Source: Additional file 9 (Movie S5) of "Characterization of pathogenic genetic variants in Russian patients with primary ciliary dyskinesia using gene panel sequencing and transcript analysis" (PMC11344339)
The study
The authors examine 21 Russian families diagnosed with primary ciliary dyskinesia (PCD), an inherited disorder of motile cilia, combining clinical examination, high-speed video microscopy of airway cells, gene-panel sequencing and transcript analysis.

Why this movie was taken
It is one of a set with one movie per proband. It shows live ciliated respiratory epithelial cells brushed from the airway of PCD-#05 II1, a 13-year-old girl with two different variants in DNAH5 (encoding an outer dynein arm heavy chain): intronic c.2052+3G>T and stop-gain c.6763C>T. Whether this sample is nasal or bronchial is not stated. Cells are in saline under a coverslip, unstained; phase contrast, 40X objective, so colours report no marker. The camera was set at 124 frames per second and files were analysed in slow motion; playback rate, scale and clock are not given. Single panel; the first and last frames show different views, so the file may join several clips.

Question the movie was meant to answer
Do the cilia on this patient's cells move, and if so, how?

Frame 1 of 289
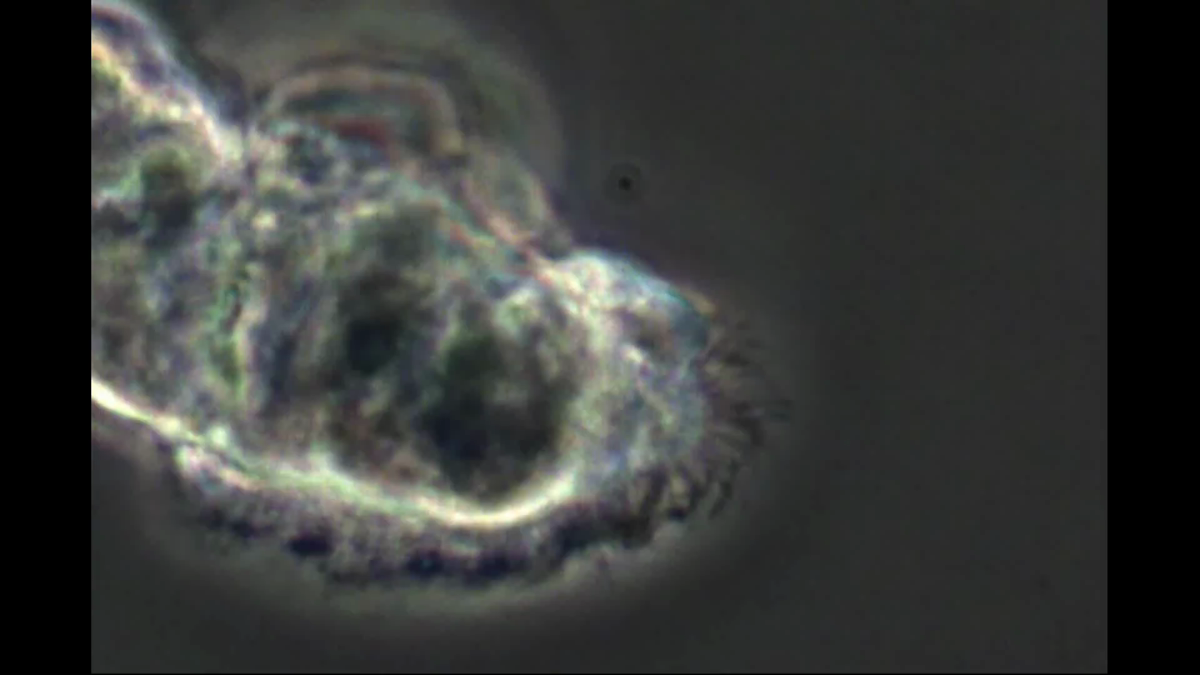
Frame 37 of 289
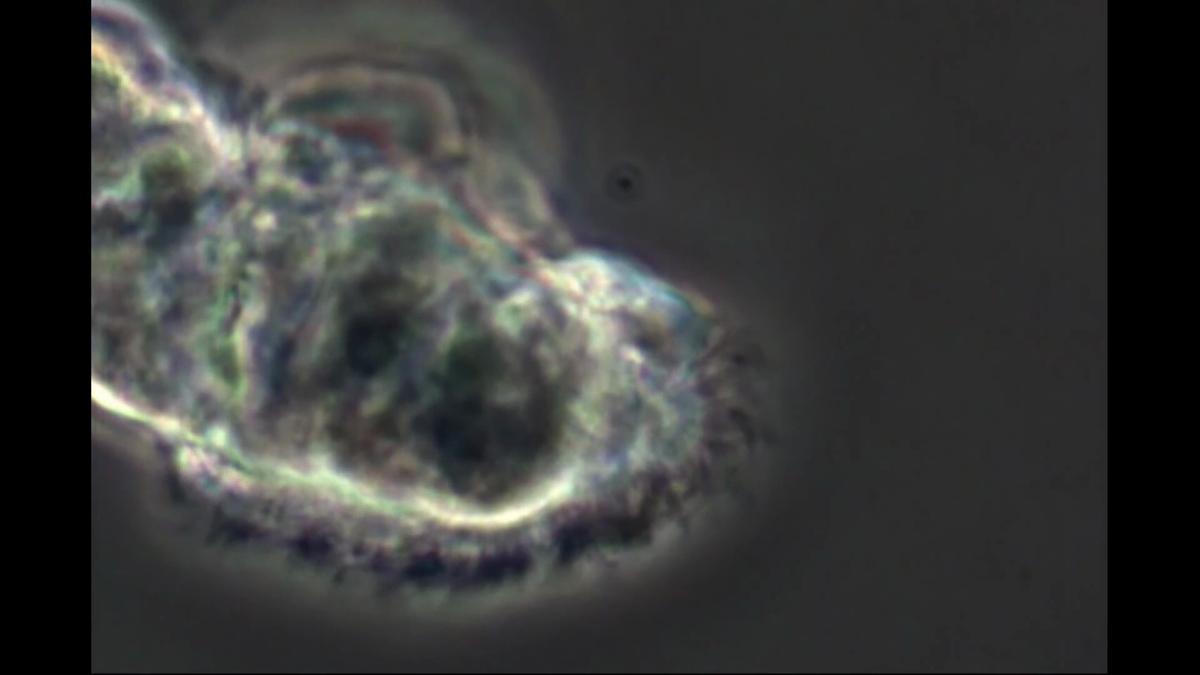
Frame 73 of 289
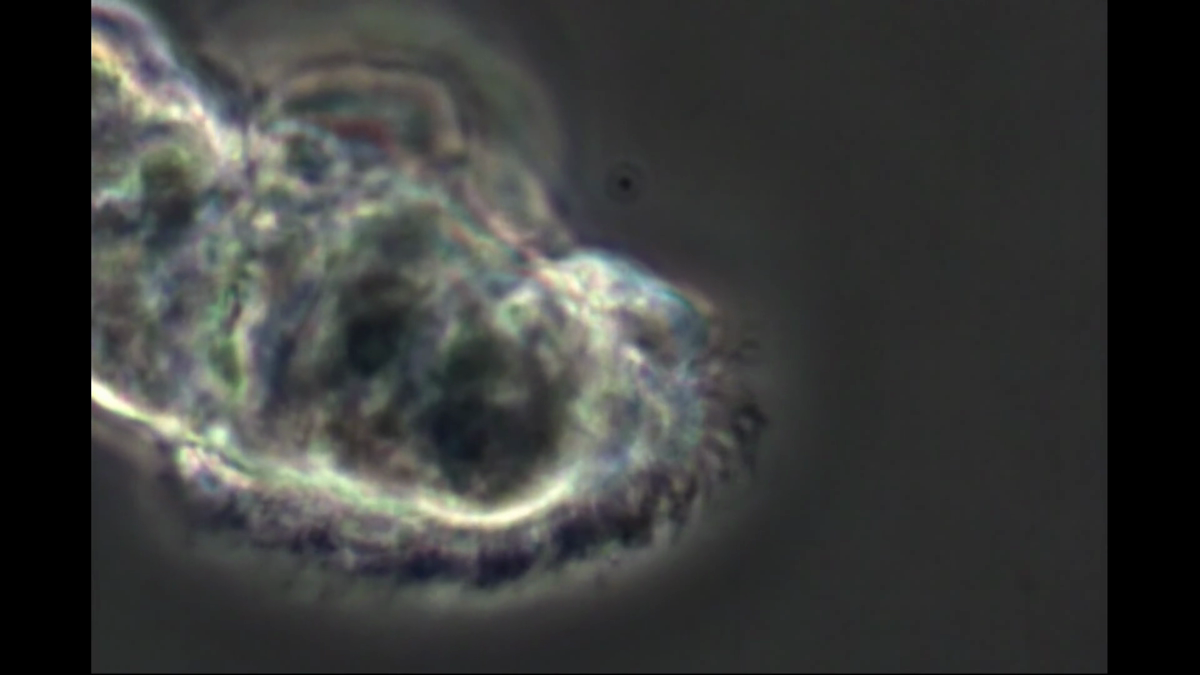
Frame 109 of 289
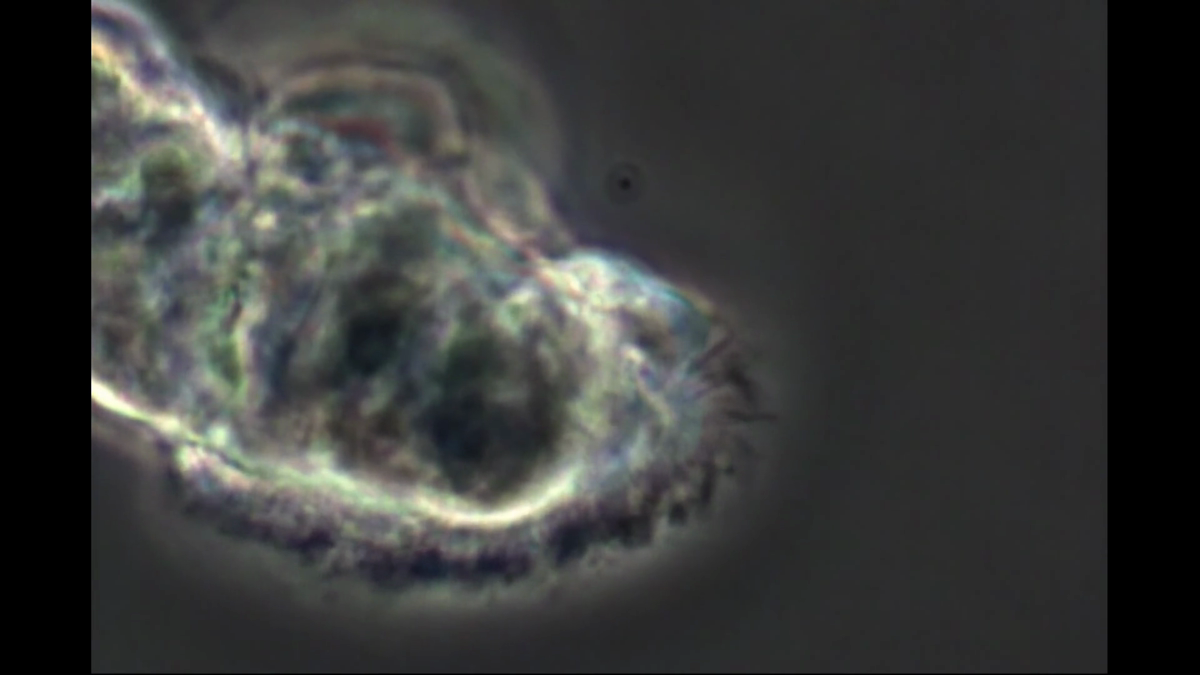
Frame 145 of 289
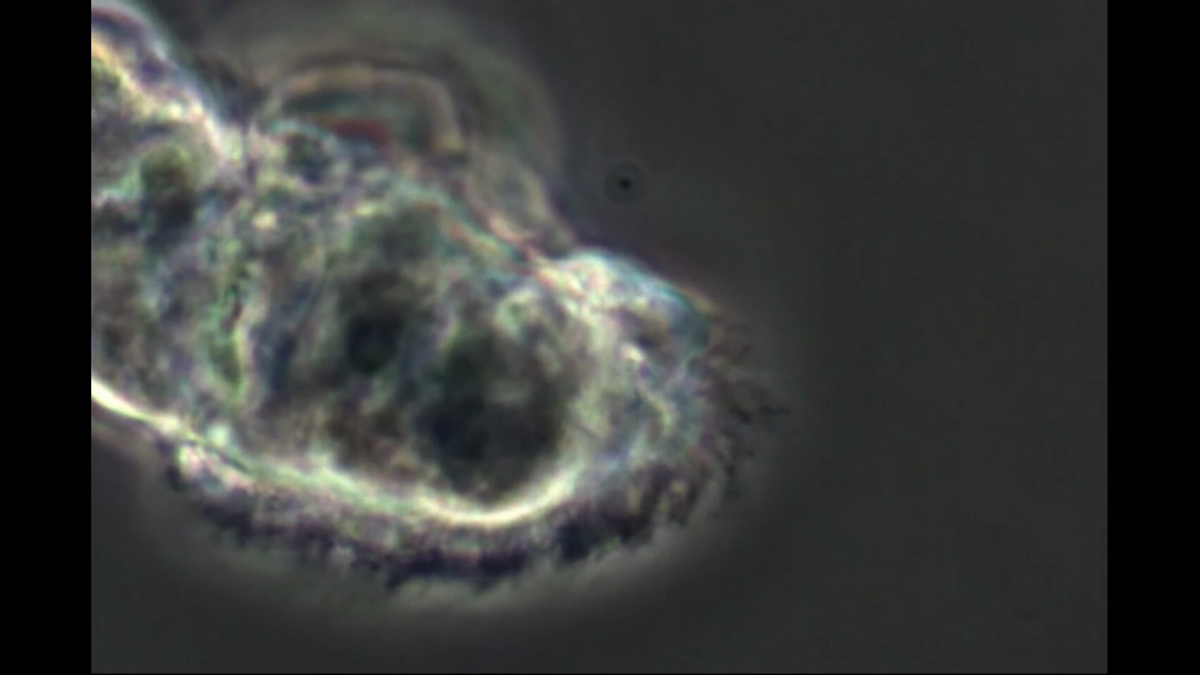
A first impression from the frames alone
Wide, repeated ciliary bending despite a DNAH5 genotype usually linked to near-immotile cilia. Seen: individual cilia reach out, hook, straighten and return while the apical borders stay fixed, so these are large-angle bends rather than flicker or drift. Known: complete loss of DNAH5 normally removes outer dynein arms, and other DNAH5 patients are reported with immotile or minimally moving cilia. Inference: the intronic +3 variant may leave some correctly spliced transcript and so some outer arms, or inner arms alone may drive these bends. The movie cannot tell these apart, and it cannot show that the variants lie on opposite alleles.

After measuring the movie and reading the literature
Patchy ciliary bending remains in a DNAH5 patient
In one of two clips from a girl with two faulty DNAH5 copies, about half the fringe of airway cilia moves and some tip cilia hook over, while most of the other clip is nearly still; the paper already describes such partial, chaotic movement, and why it remains is untested.

What could not be tested comes first: no bend angle was measured, and no transcript, staining or electron microscopy is shown for this girl in the parts of the paper read. The movie can say that cilia move, not why.

They do move, in places. After repeated frames were removed and clips registered, 25 of 43 fringe patches in clip 1 change shape (tip 11 of 12, underside 14 of 28), while cell bodies stay at 0.01-0.03. Tip cilia extend, hook and straighten over a fixed border, with drift below one pixel at half resolution. Clip 2 speaks against a general claim: 4 of 9 patches move beside the cleft, modestly by eye, and only 1 of 37 along the long border. Wide bending belongs to the tip of one clump.

Among five other movies, motion is clear in two (#06, #04), weak in #02, uncertain in #01 and absent in the scorable clip of #10. Within each of #04, #05 and #06 one clip is mostly still, so ranking patients is unsafe. Patches overlap and lines were hand-placed.

The authors already describe subtotal paresis with chaotic, rigid strokes of individual cilia in this girl, and give the phase: father carries +3G>T, mother the stop. The premise that DNAH5 loss leaves near-immotile cilia is a tendency: the authors report rigid strokes in #02, whose cilia lack DNAH5, and a review counts 25 of 83 dyskinetic in what I infer is its two-truncating group. Residual mosaic dyskinesia is thus enough, though the #05 tip does exceed anything clear in #02.

A leaky +3 allele remains possible but weak. Three of three opened carriers have moving patches, yet #01, with two truncating alleles, scores 9 of 31 (median 0.20) against 14 of 39 (0.16) and 11 of 37 (0.03) in the +3 homozygote. Drift may inflate #01, but it cannot be set aside as still. Proximal DNAH5 and WT-size transcript in carriers #03 and #04 may come from their missense or in-frame second alleles. Another study has a patient with some proximal DNAH5 and immotile cilia, so residual protein need not mean motion. Partial function after splice variants is known for ODAD1.

Verdict: real, patchy residual motility, already in the source paper; only the patch counts and clip-to-clip contrast are added here.

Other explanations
1. Leaky +3 splicing leaves some normal DNAH5: about 15%. The deciding tests (transcript and protein in #05 or #06) are not shown and cannot be run here. For: 3 of 3 opened +3 carriers (#04, #05, #06) have moving patches; proximal DNAH5 is seen in #03 and #04. Against: #01, with two truncating alleles, scores as high (9 of 31, median 0.20) as #06a (14 of 39, median 0.16), although drift and debris may inflate it; #06b (0.03) and #04b (0.03) have the same median as the immotile control #10b (0.03); #03 and #04 carry a missense or in-frame second allele that could supply the protein and the WT-size band; the authors predict a premature stop. Rhythm gives no support: rebounding patches are 11 of 43 in #05a, 9 of 39 in #06a, 9 of 37 in #06b, 0 in #01, #02, #04 and #10b, but #06 lags scatter from 18 to 59 frames and many sit at the search limit.
2. Passive motion by flow or tethered neighbours: about 10%. Border fixed and neighbours out of step by eye; no flow or phase measurement was made. It may contribute in tufts and in #01.
3. Drift, repeated frames or compression: under 2% for the clip 1 tip; repeats removed, bodies static.
4. Both variants on one chromosome: excluded by the reported segregation.

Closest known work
PMC11344339 (source, opened) is nearest: same patient, same motion in words. Left as new: only the patch counts and the contrast between the two clips.
PMC11874857 (opened, passages): DNAH5 review; dyskinetic cilia in 25/83, 14/39 and 8/17 by genotype column, p=0.554 (column names inferred). Same residual motion; no bend measure, not this variant in the passages read.
PMC12310455 (opened, passages): TEM, staining and tomography in DNAH5 patients; outer arms in about 34% of axonemes in one, some proximal DNAH5 in another. Differs and cuts against a simple link: that second patient (nonsense plus missense) was immotile.
PMC10651219 (opened, passages): ODAD1 splice variants with partial function and slow, coordinated beating; different gene, wild-type protein absent.
PMC8835943, PMC13256310 (listings only): mild PCD with truncated ODAD1; homozygous intronic DNAH5 deletion with total immotility, which runs against assuming that intronic DNAH5 variants spare motion.

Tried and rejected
Full-resolution registration gave no output; half resolution used. Kymograph SD ratios dropped: the #10 line missed the cilia. Clip #10a was excluded for low contrast (2.2), although it scored 0.19 with 25% of patches above 0.3; this shows the measure rises falsely on faint cilia. #10b is the control (0.03; body 0.02). #02 changed between passes: 3 of 50 above 0.3 in a check, 0 of 40 in a check (contrast filter, shorter lags, split lines). #01 is left uncertain: 4-6 half-resolution px drift, debris, no convincing strokes by eye. #06a also drifted 5 px before registration. Frequency in Hz not given: frame rate uncertain; lags of 35-54 frames cover about three cycles of 142 frames. A motility ranking by genotype was rejected. Fringe lines were hand-placed and unblinded, and adjacent patches overlap, so counts are not independent.

